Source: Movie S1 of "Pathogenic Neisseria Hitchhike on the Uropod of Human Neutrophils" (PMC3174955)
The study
The authors add live Neisseria gonorrhoeae or N. meningitidis to neutrophils (PMNs) freshly isolated from human donor blood and allowed to settle on glass-bottom dishes, at about 100 bacteria per cell, and film how the two interact. A polarized, migrating PMN has a pseudopod at its front, a cell body, and a uropod at its rear.

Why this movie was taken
It is part of the basic live-cell description of contacts between bacterial microcolonies (clusters of bacteria) and a PMN. The caption names the bacteria as N. meningitidis strain FAM20, wild type and piliated; the related still figure says N. gonorrhoeae, so the species is not fully certain. Single panel, differential interference contrast (DIC), greyscale, no fluorescent marker, 63x oil objective, 37°C and 5% CO2. One image every 5 s (0.2 Hz); the printed clock runs from 00:00 to 07:15 (min:s). No scale bar is given.

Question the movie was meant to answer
When a PMN and a bacterial microcolony meet, what happens to the bacteria, and where are they relative to the cell over time?

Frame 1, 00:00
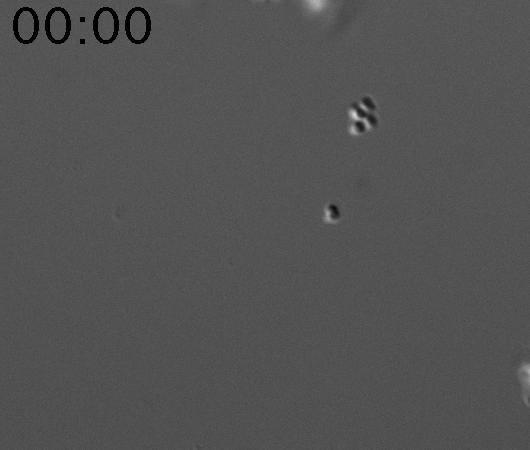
The system pairs a human phagocyte with a pathogen that lives in clusters. Neisseria divide into diplococci, and piliated strains extend type IV pili, retractile fibres that bind neighbouring bacteria and surfaces; pilus-pilus contacts hold the cells together as a microcolony. Neutrophils (PMNs) crawl by polymerizing actin in a pseudopod at the front while myosin contracts the rear, which ends in the uropod. They can sense bacterial products and host-derived attractants, and in the textbook encounter they meet prey at the front and engulf it there. The experiment tests whether that holds for a clump joined by pili: is it swallowed, ignored, or carried on the cell surface, and at which pole?

At 00:00 the encounter has not begun. A small microcolony, with roughly half a dozen cocci resolved by their refractive relief in DIC, sits on open glass, and a smaller unit, probably a single diplococcus, lies a few bacterial lengths away. No PMN touches either one. Bright, thick bodies cut off by the top and right borders are probably PMNs, though larger bacterial clumps are possible. One still image cannot show whether any cell is migrating or whether the bacteria are attached to the glass.

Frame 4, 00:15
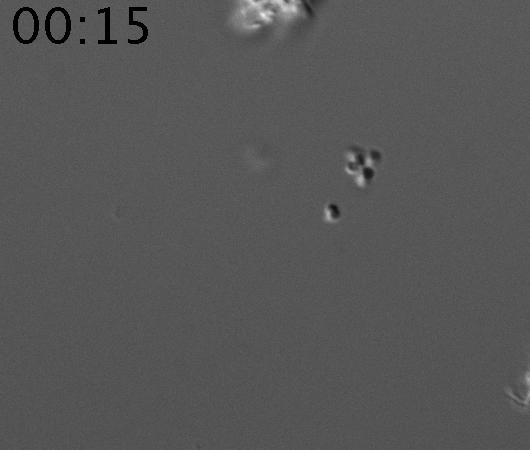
The microcolony is moving as one unit before any PMN reaches it. It travels a little more than its own width in 15 s, veering slightly and closing on the diplococcus, which stays fixed and is probably stuck to the glass. Its cocci turn and change their packing but stay together, as expected if flexible pilus contacts hold them. Type IV pili that extend, grip the glass and retract could pull it along this way (twitching motility). Drift in the medium is a real alternative, because a faint out-of-focus body, probably floating above the glass, moves in broadly the same direction.

The body at the upper border now shows a broad, coarsely textured edge, and the one at the right border pushes out a thin, curved margin resembling a lamella. Both look more like PMNs than bacterial clumps. The upper cell is probably crawling in, but neither its front nor its uropod can be identified yet, and no PMN touches the microcolony.

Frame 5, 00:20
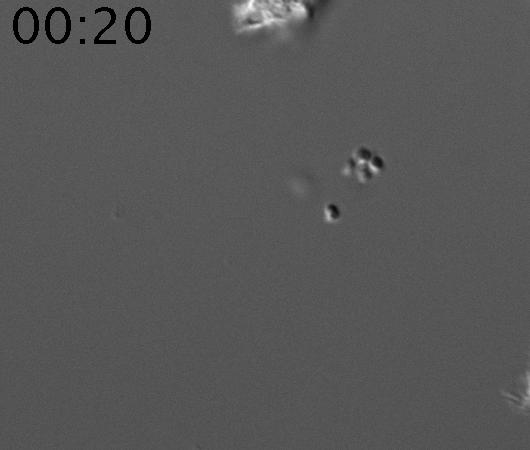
The microcolony has stopped travelling but is still turning or repacking. Its centre barely shifts in 5 s relative to the stuck diplococcus, while its cocci take up a new arrangement and tilt differently through the focal plane. No member visibly leaves, so the links between bacteria give way without breaking, as flexible, retracting pili would allow. The clump is probably tethered to the glass and pivoting on it, although passive rocking would look similar.

This weakens the drift explanation. The faint out-of-focus body moves by about a microcolony width over the same interval, so whatever carries it is not carrying the clump. Stop-and-go movement fits pilus-driven twitching better, though flow is slower near the glass, so drift during the first 15 s is not excluded.

Both PMNs reshape their visible margins, and the one at the right border now shows fine, streak-like projections, probably actin-rich ruffles. Neither clearly advances or touches the bacteria.

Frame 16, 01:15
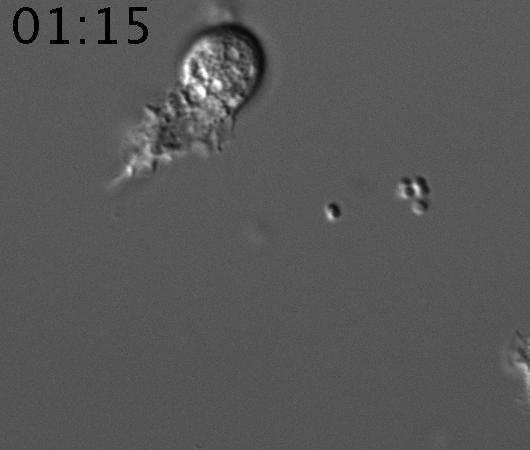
The upper cell is now clearly a polarized, crawling PMN, and the edge seen earlier was its pseudopod. A thin, ruffled sheet spreads ahead of the granule-filled body, and the smooth, rounded body then follows. Actin polymerization probably drives the sheet forward, while myosin contraction brings up the rear. The front first spreads straight into the field, then swings away from the bacteria and narrows by 01:15 to a ragged process with a spike. This path gives no sign of chemotaxis toward the microcolony. Faint out-of-focus material lies behind the body; it could be the uropod or something attached to it.

The microcolony wanders independently, approaching the fixed diplococcus by 00:30, backing off, then moving farther away while its cocci repack without visibly separating. Such reversals fit competing pilus retractions better than steady drift. However, the small floating body also stalls from 00:20 to 00:30, sinks into focus beside the stuck diplococcus at 00:35 and drifts off again by 00:45, so stop-and-go movement alone does not prove twitching; eddies or Brownian motion could contribute. The PMN has not visibly touched the microcolony.

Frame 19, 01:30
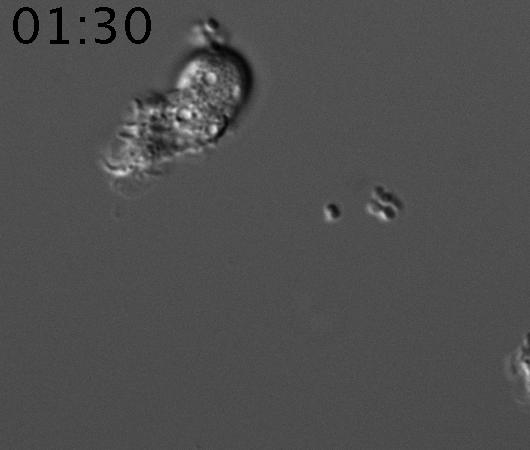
The PMN keeps its front pointed away from the free microcolony while its body draws up behind, towing a small clump at its rear, probably bacteria. The body moves mainly across the line joining it to the microcolony, so it neither closes on the bacteria nor flees them. The faint material noted behind the body at 01:15 follows the advancing cell and by 01:30 resolves into small rounded units joined to it by a narrow neck. Their size and relief resemble the free cocci, so this may be another microcolony held at the uropod; knobbly uropod membrane or debris is still possible. How it got there was not seen.

At the front, the spike persists to 01:20, then shortens and gives way to a curved ruffle with a very thin sheet ahead of it. Actin assembly has probably switched from a narrow process to a new lamella. Granular contents move into the neck behind it, as expected if rear contraction pushes cytoplasm forward.

The free microcolony pauses, then moves about its own width back toward the diplococcus, packing into two rows. It remains untouched by the PMN.

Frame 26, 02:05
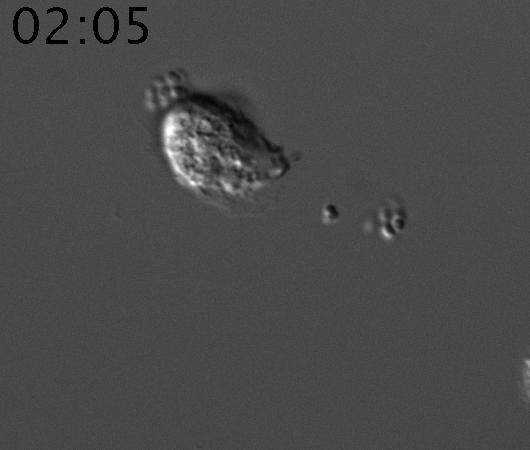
The PMN has rebuilt its front and turned toward the free bacteria, still carrying its rear clump. The old pseudopod splits into two lobes by 01:35. By 01:50 ruffles spread from the flank facing the bacteria, and the lobes then withdraw as the new sheet takes over, leaving a smooth, rounded side by 02:05. Competing actin-rich fronts probably drive this, with myosin contraction clearing the losers. The turn makes sensing of the microcolony plausible, but spontaneous turning could look the same.

The towed clump now resolves into rows of cocci, which strengthens its identification as a microcolony. It stays outside the cell outline and ends roughly opposite the new front. Rearward cortical flow may drag attached bacteria there, although body rotation could contribute.

The free microcolony nearly meets the diplococcus at 01:35, then retreats and repacks. By 02:05 the PMN's tip is well under a cell length from the diplococcus, with no contact yet with either target.

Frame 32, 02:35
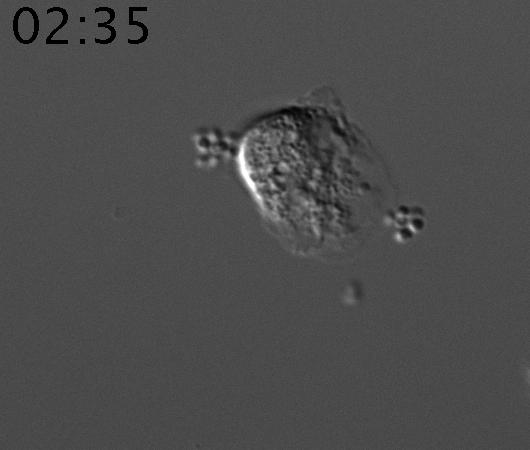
The PMN turns its narrow tip into a broad leading lamella and meets the first free bacteria, but pushes them aside instead of engulfing them. From 02:10 its front fans out in folded ruffles, probably because actin assembly spreads along a wider stretch of membrane, and the granule-filled cytoplasm follows. By 02:20 a pointed ruffle reaches the diplococcus, and by 02:25 the thin edge is against it. The diplococcus then comes loose and moves ahead of the cell. At 02:35 a blurred body beyond the front is probably this same pair, lifted off the glass. No phagocytic cup is seen, so its hold on the glass probably failed before the PMN gripped it.

The free microcolony keeps repacking and shifts only slightly, while the lamella advances until its faint margin is at or almost at the nearest coccus. Adhesion cannot yet be judged. The other clump stays outside the smooth rear, now trailing directly behind the advance on a narrow neck, which supports firm attachment at the uropod.

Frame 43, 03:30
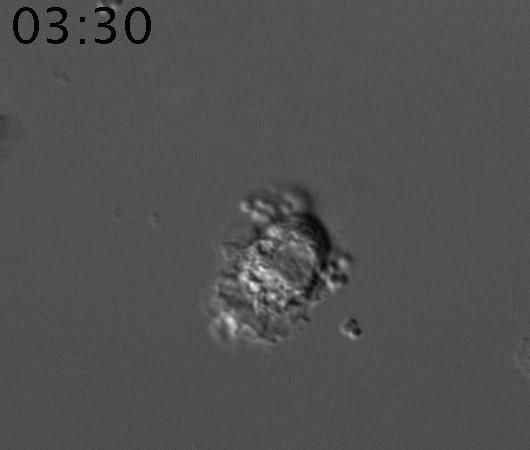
The PMN has picked up the free microcolony, apparently on its surface rather than by engulfing it. At 02:45 a thin lamella spreads to the clump. By 02:55 that sheet has collapsed into a crumpled fold, and the clump is drawn in against the cell body. It then travels with the PMN until 03:30, its cocci still resolved outside the smooth flank, so it is attached. Pili or other adhesins probably grip membrane coupled to rearward-flowing actin; no phagocytic cup is visible, though a membrane fold over the nearest cocci is possible.

The PMN meanwhile abandons that front and ruffles strongly on a side away from the new clump. Its body shortens and probably thickens as the rear contracts. Both clumps now sit beside the rounded rear half, and the older one blurs, probably lifted above the glass.

The small loose unit wanders along the front, lying against the lamella's edge at 02:45 without being held, then settles beyond the cell at 03:05. It shows three cocci, one more than the displaced pair did, so a coccus was hidden earlier or this is another unit. It stays put there, uncaptured.

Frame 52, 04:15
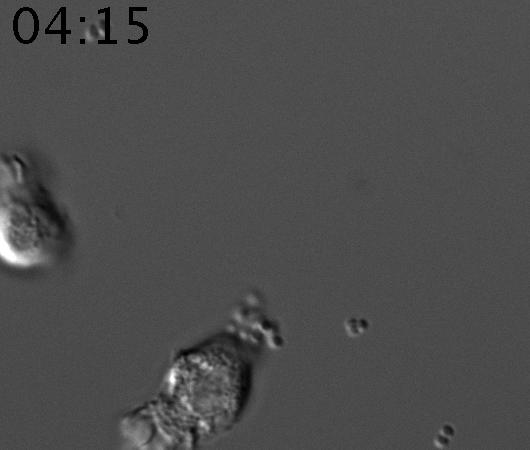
The PMN sweeps both attached microcolonies to its uropod, where they come together as one mass. From 03:30 to 03:50 it commits to the new front and stretches out behind a broad, folded lamella, away from the bacteria. The older clump trails at the rear tip, while the newer one still rides the flank. By 04:00 the granule-filled body has moved ahead of a smooth, blurred rear bulge, and the newer clump lies in the notch between them. The bulge then shrinks, probably as myosin contraction pushes its contents forward, and by 04:05 the clumps meet.

The newer clump rides forward with the cell until 04:00, then hardly advances over the glass while the body moves on by about three coccus widths. It therefore shifts rearward along the cell, as expected if it is coupled to rearward-flowing cortex, although shape change, or a pull from the older clump's pili, could contribute. Cocci remain resolved outside the cell at 04:15, which argues against bulk engulfment. Pili probably join the clumps, but contact alone does not prove it.

The loose unit repacks in place, left behind. Another PMN moves in from the side, and a pair of cocci enters at the lower border.

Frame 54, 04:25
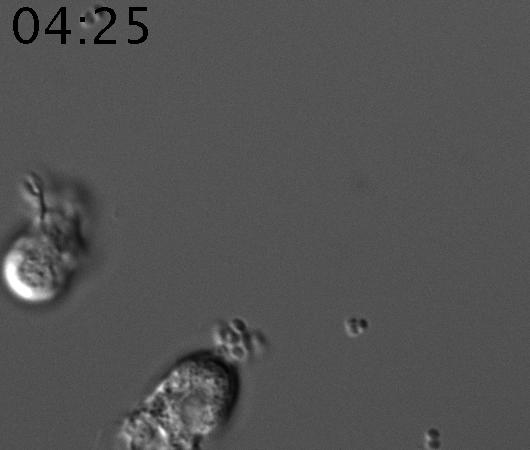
The PMN now tows the joined bacteria as a single load at its uropod. As the rounded rear draws forward, the mass follows by a similar distance and stays at the uropod, while the loose cluster on the glass does not move, so drift of the medium is an unlikely cause. The mass also tightens from a loose spread into a compact, multi-row clump. Pilus retraction between cocci would do this, although rotation of the clump could look the same. Cocci remain resolved beyond the cell edge, so engulfment of the whole clump is still not seen.

The PMN's body narrows and granular cytoplasm fills the smooth lobe at the front, probably squeezed forward by rear myosin contraction.

The second PMN moves steadily inward with a thick, rounded body and no flat lamella ahead, so it may be weakly attached and drifting rather than crawling. Its trailing stalk could be a membrane tether or attached bacteria.

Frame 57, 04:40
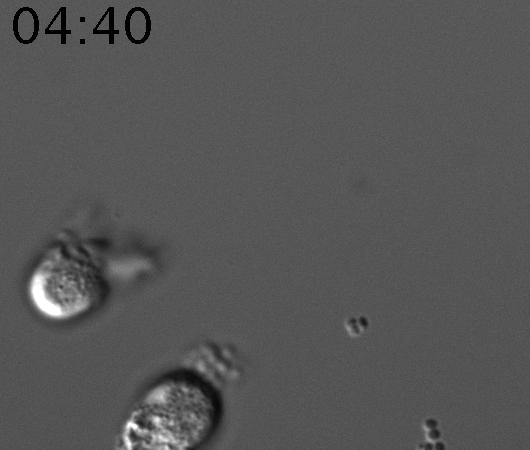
The first PMN keeps towing the joined microcolonies at its uropod, and the attachment holds under the pull of crawling. Its rounded rear and the bacterial mass advance by about the same distance, while the loose cluster on the glass stays put. The cocci blur from 04:35, probably because the mass rises or tilts above the focal plane, but they remain beyond the smooth rear edge, so there is still no sign of bulk uptake.

The second PMN is actively reshaping. Its stalk shortens and crumples into folds on the body by 04:35, as a new protrusion, seen only out of focus, lengthens from the adjoining flank. This makes the stalk more likely a membrane process than a tether or bacteria. Actin assembly is probably building a pseudopod above the glass; the body shifts the same general way, favouring active movement over pure drift, though adhesion may be weak.

At the lower border, more cocci enter behind a diplococcus, so another free microcolony is probably twitching in.

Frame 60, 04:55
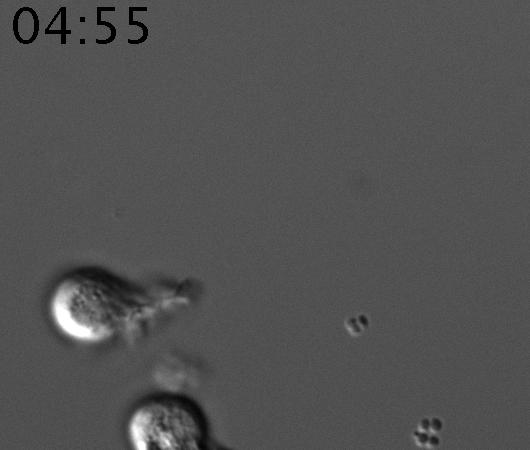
The first PMN appears to be turning, and its bacterial load turns with it. Its smooth rear swings round as the body leaves the field, and a low, thin margin emerges at the lower border by 04:55, probably a new lamella on the side of the incoming microcolony. The towed mass shifts sideways and stays at the rear, roughly opposite that margin, while the loose cluster stays put. Attachment to a uropod that is repositioned by cortical flow or body rotation would explain this. Cocci are still resolvable outside the cell at 04:50 but blur by 04:55, probably as the mass lifts higher, so individual attachments can no longer be followed.

The second PMN polarizes. Its protrusion comes into focus by 04:45 and then ruffles at its base, probably after reaching down toward the glass. The old folds smooth away and the rounded body follows, strengthening the case for active crawling.

The incoming microcolony enters fully by 04:45, then mostly repacks into two rows without losing visible members.

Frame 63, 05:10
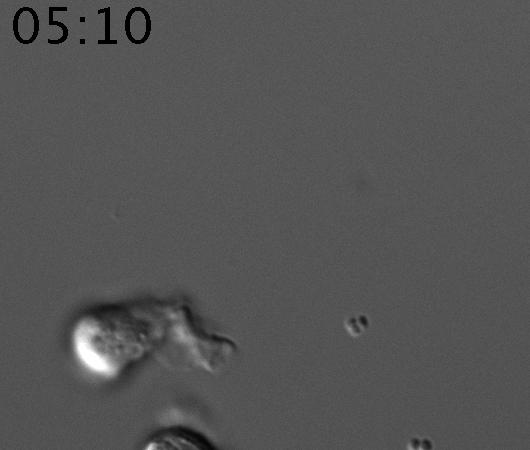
The second PMN has brought its front down onto the glass and begun to migrate. Its ragged, out-of-focus protrusion broadens by 05:00, then fans out by 05:05 into a thin lamella with folded ruffles along its edge, now mostly in focus. Branched actin growth along a newly adherent edge probably drives this. The rounded body follows and elongates, and granular cytoplasm reaches the base of the sheet by 05:10. A small blurred bulge appears at the trailing underside by 05:00 and merges into a tapering rear, possibly an early uropod or a bleb. This ends the earlier suspicion of passive drift.

The first PMN keeps leaving the field, and its blurred load follows at nearly the same speed, still attached at the rear. Its thin side margin is no longer visible, but the tip of its rounded rear, which had been travelling obliquely one way until 04:55, now shifts toward the margin's side as it recedes. This change of course supports the suggested turn.

The incoming microcolony briefly loosens, then reverses and retreats until only two cocci show, while the stuck cluster stays still. That fits twitching rather than uniform flow.

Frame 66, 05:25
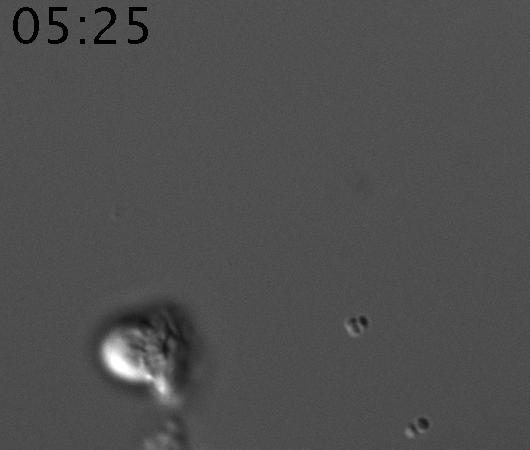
The second PMN abandons the lamella it had just spread and builds a new process from the flank facing the first PMN and its bacterial load. The old sheet crumples at 05:15, blurs at 05:20 as it probably peels off the glass, and is drawn into the body by 05:25, so its adhesion was short-lived. Meanwhile a small fold on that flank lengthens into a narrow process ending close to the towed bacteria, with no contact visible. Actin assembly has probably shifted there while contraction clears the losing front and pulls up the rounded rear. Attractants from the bacteria or the first PMN could steer this, but so could spontaneous front competition.

The first PMN's body leaves the field, and its load follows, regaining a lumpy texture by 05:25, consistent with cocci still outside the rear.

The incoming bacteria almost disappear at 05:15, then return as only two or three cocci; the earlier clump may have split out of view, or this is another unit. The stuck cluster stays put.

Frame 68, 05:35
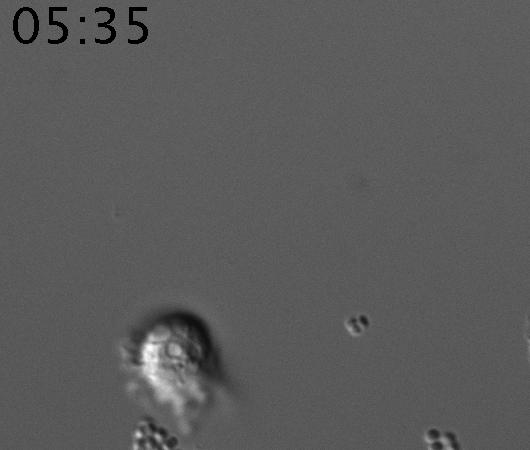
The second PMN widens its narrow process into a broad, ragged front facing the bacterial load. By 05:30 the process has thickened at its base, and by 05:35 it has spread into several blurred lobes, one ending almost beside the nearest cocci. Actin assembly has probably spread along this flank, with the lobes still above the glass. The smooth rear bulge shrinks as granular cytoplasm fills it, and the body shifts toward the new front. Fine folds on the opposite flank could be remnants of older protrusions or new ruffles. No contact or phagocytic cup can be resolved.

The load comes into sharp focus by 05:30 as a compact clump of separate cocci, clearly extracellular where visible, and then barely moves. The first PMN may have paused or let go; with that cell out of view, continued attachment cannot be checked.

The small unit near the border shifts and now shows about four cocci, so the earlier two or three were probably part of a larger clump. The stuck cluster stays put.

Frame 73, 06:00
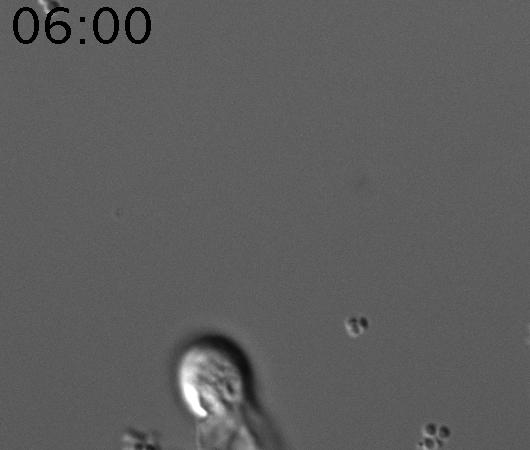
The second PMN consolidates its competing lobes into one leading sheet and crawls past the towed bacteria without visibly picking them up. At 05:40 the front still has several ragged lobes, plus a pointed process on the flank away from the load. By 05:45 the folds on the opposite flank have gone and a thin lamella with a central ridge spreads ahead; by 05:55 the body is drawn out behind it, with a smooth, rounded rear. Actin assembly has probably concentrated at one adherent front while myosin contraction rounds up the rear. The sheet then swings away from the load, which weakens the idea that the cell was homing on it.

The load blurs, nearly leaves the field by 05:50, then partly returns by 06:00. Renewed towing by the hidden first PMN would explain its departure, but release is not excluded.

The border microcolony advances, retreats and returns with four or five cocci, consistent with twitching, while the stuck cluster stays put. At the upper border a small body about the size of a coccus or a pair appears at 06:00, probably another bacterial unit.

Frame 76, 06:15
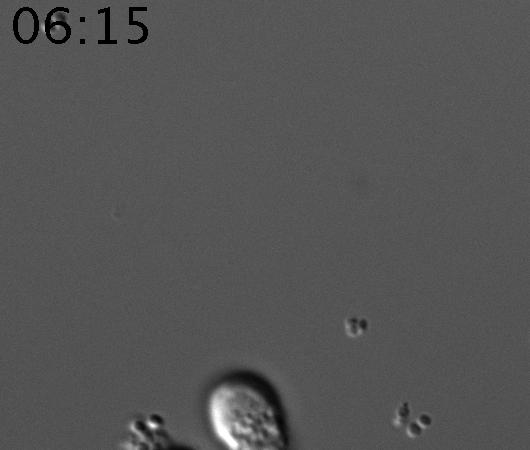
The first PMN probably still carries its bacteria. As the load comes back into the field, the dark, curved edge of a cell appears right beside it from 06:05 and stays there to 06:15. This edge is most likely the first PMN's rounded rear, so release, left open at 05:35, now looks less likely. The cocci sharpen into separate rows outside that edge, still extracellular where visible.

The second PMN keeps crawling out of view. Granular cytoplasm replaces the thin sheet in the visible part by 06:05, and the smooth rear follows, probably drawn up by myosin contraction behind a front now hidden. No bacteria are visible on this rear, so passing close to the load did not lead to visible capture.

The border microcolony moves fully into the field and loosens into two pairs with a gap between them; unseen pili may still link them. The stuck cluster stays put, which favours twitching over uniform flow. The bacterial unit at the upper border moves a little farther in and is still only about one pair in size.

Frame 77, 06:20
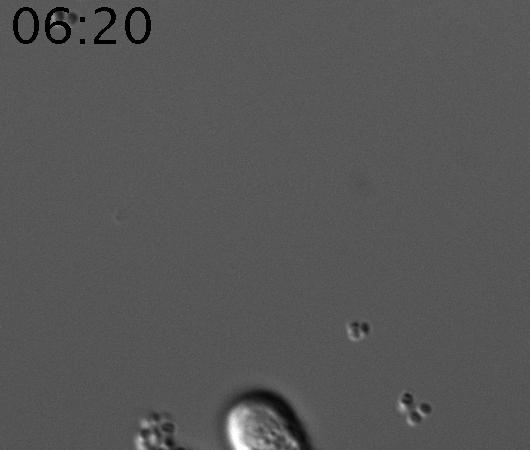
The border microcolony closes up again. The two pairs that stood apart at 06:15 now touch in a compact group of four or five cocci, and the group has moved about one coccus width farther into the field, away from the border. Loosening followed by rejoining within seconds fits pili that kept the pairs linked and then retracted, though chance re-contact could look the same. The stuck cluster keeps its arrangement.

The second PMN keeps crawling out, its smooth, bacteria-free rear drawing forward by a small fraction of a cell length. It travels obliquely, toward the border microcolony's side and away from the load, another sign that it is not homing on the load.

The load turns or repacks into a broader group of about ten cocci, still resolved and outside any visible cell. Only a sliver of the adjoining dark edge remains, so attachment to the first PMN is likely but hard to check. The unit at the upper border now shows two cocci, supporting its identification as bacteria.

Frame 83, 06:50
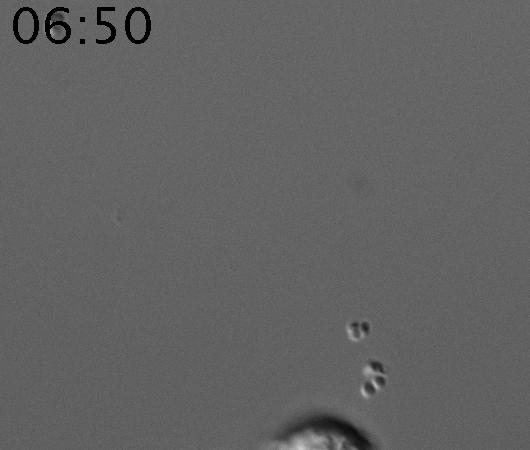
The border microcolony pulls itself toward the stuck cluster, roughly halving the distance between them. It repacks in place until about 06:35, then moves faster, turning from a triangle into a bent chain and then a compact group of four or five cocci without visibly losing any. The stuck cluster does not move, so pili that grip the glass, or perhaps the cluster itself, and retract would explain this better than uniform flow. They have not joined by 06:50.

The second PMN keeps sliding out until about 06:35, then stops receding, and throughout it works sideways toward the microcolony's side. Crumpled folds, probably actin ruffles though attached bacteria are possible, appear on that flank at 06:25. From 06:40 the visible cell widens and its margin roughens, so it may be turning, and this edge can no longer be assumed to be the uropod. It has not touched the microcolony.

The load stays resolved beside the dark cell edge until 06:35, then blurs and leaves with it by 06:45, consistent with continued towing by the first PMN.

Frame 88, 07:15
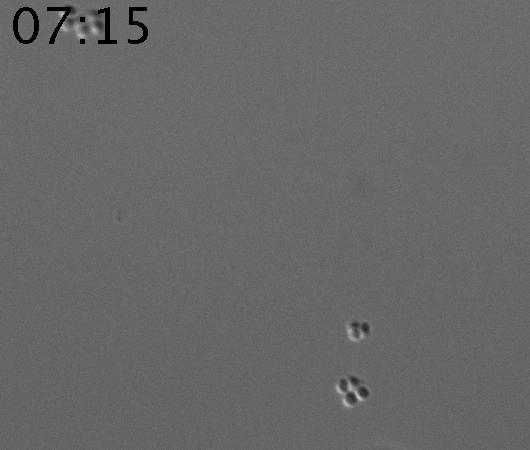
The border microcolony reaches the stuck cluster's side but does not join it. At 07:00 it lies less than about one coccus width away, as two side-by-side pairs; it then regroups and backs off by 07:15, with four cocci clear and perhaps a fifth out of focus. Competing pili pulling in different directions would explain the reversal, while the cluster stays fixed.

The second PMN resumes leaving, its smooth rear sliding out until only a faint halo remains, so the turn suggested at 06:50 did not develop in view. It passes close to the microcolony without visible contact or capture. The unit at the upper border enters as several cocci that separate and regroup, so it is another microcolony.

Over the whole movie, one PMN picked up a microcolony on its flank, and that clump ended at the uropod with an older one, apparently extracellular. No engulfment was seen, but DIC cannot exclude uptake of single cocci, and later fate is unknown.

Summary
Neutrophils crawl by building actin-rich fronts and contracting their rear, while piliated Neisseria move and stay together as flexible microcolonies. The free microcolony shifted and repacked before any contact (from 00:05), probably by pilus retraction, though eddies or Brownian motion may contribute. The first PMN already carried a clump at its rear, resolved as cocci by 01:45; its capture was not seen. The PMN turned toward the free bacteria, and its lamella displaced a diplococcus (02:20–02:35). It then drew the microcolony onto its flank (02:45–02:55). After it repolarized away, the new clump shifted rearward along the cell and met the older one at the uropod (04:05–04:10), probably through coupling to rearward-flowing cortex. The joined mass tightened and was towed (04:15–05:25), with cocci still resolved outside the cell where in focus, and probably remained attached until it left view (06:45). A second PMN polarized and passed close to the load (05:35–06:00), then to another microcolony (06:50–07:15), without visible capture.

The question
The movie answers this partly. The microcolony that met the PMN attached as a group near the advancing front, rode the flank, moved to the uropod and was towed there, apparently outside the cell. The key times are 02:45–02:55 (pickup), 03:30 (flank), 04:00–04:15 (arrival at the uropod) and 04:25–04:40 (towing). The older clump at 02:05 shows the same end position. No phagocytic cup or bulk engulfment was seen. However, only one complete sequence was filmed, DIC cannot exclude uptake of single cocci or overlying membrane folds, and both cell and load left the field, so later uptake or killing is unknown. Uptake from this position is possible: in another movie of the study (Movie S3, stained N. meningitidis), a few cocci sit at the uropod for about four minutes and then move forward to lie between the nuclear lobes, so being towed may be a stage before entry.

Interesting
The lamella displaced the diplococcus but captured the microcolony. Capture may need several pilus contacts, or the diplococcus may simply have been weakly held. Confidence is low, with one case each. Comparing capture by clump size in wild-type, non-piliated and retraction-deficient (pilT) bacteria would test this, with clumps matched for size and shape because gonococci lacking PilT do not form normal microcolonies (PMC5142622).

Two clumps met at the uropod and became compact. The uropod could gather bacteria and let pili fuse separate microcolonies, as free gonococcal microcolonies do when they crawl together and rearrange (PMC5142622). Meeting is fairly certain; active fusion is less so, since rotation could mimic tightening. Differently labelled microcolonies, with and without PilT, would show whether they mix; blocking myosin or actin would test rearward transport.

The second PMN passed near bacteria without capturing them, and neither PMN showed consistent homing. These microcolonies may attract PMNs poorly, or the dish may already contain uniform attractant. Confidence is low, because two cells and short paths cannot exclude chance. Tracking many PMNs around microcolonies, with killed bacteria and a known attractant source as controls, would test it.

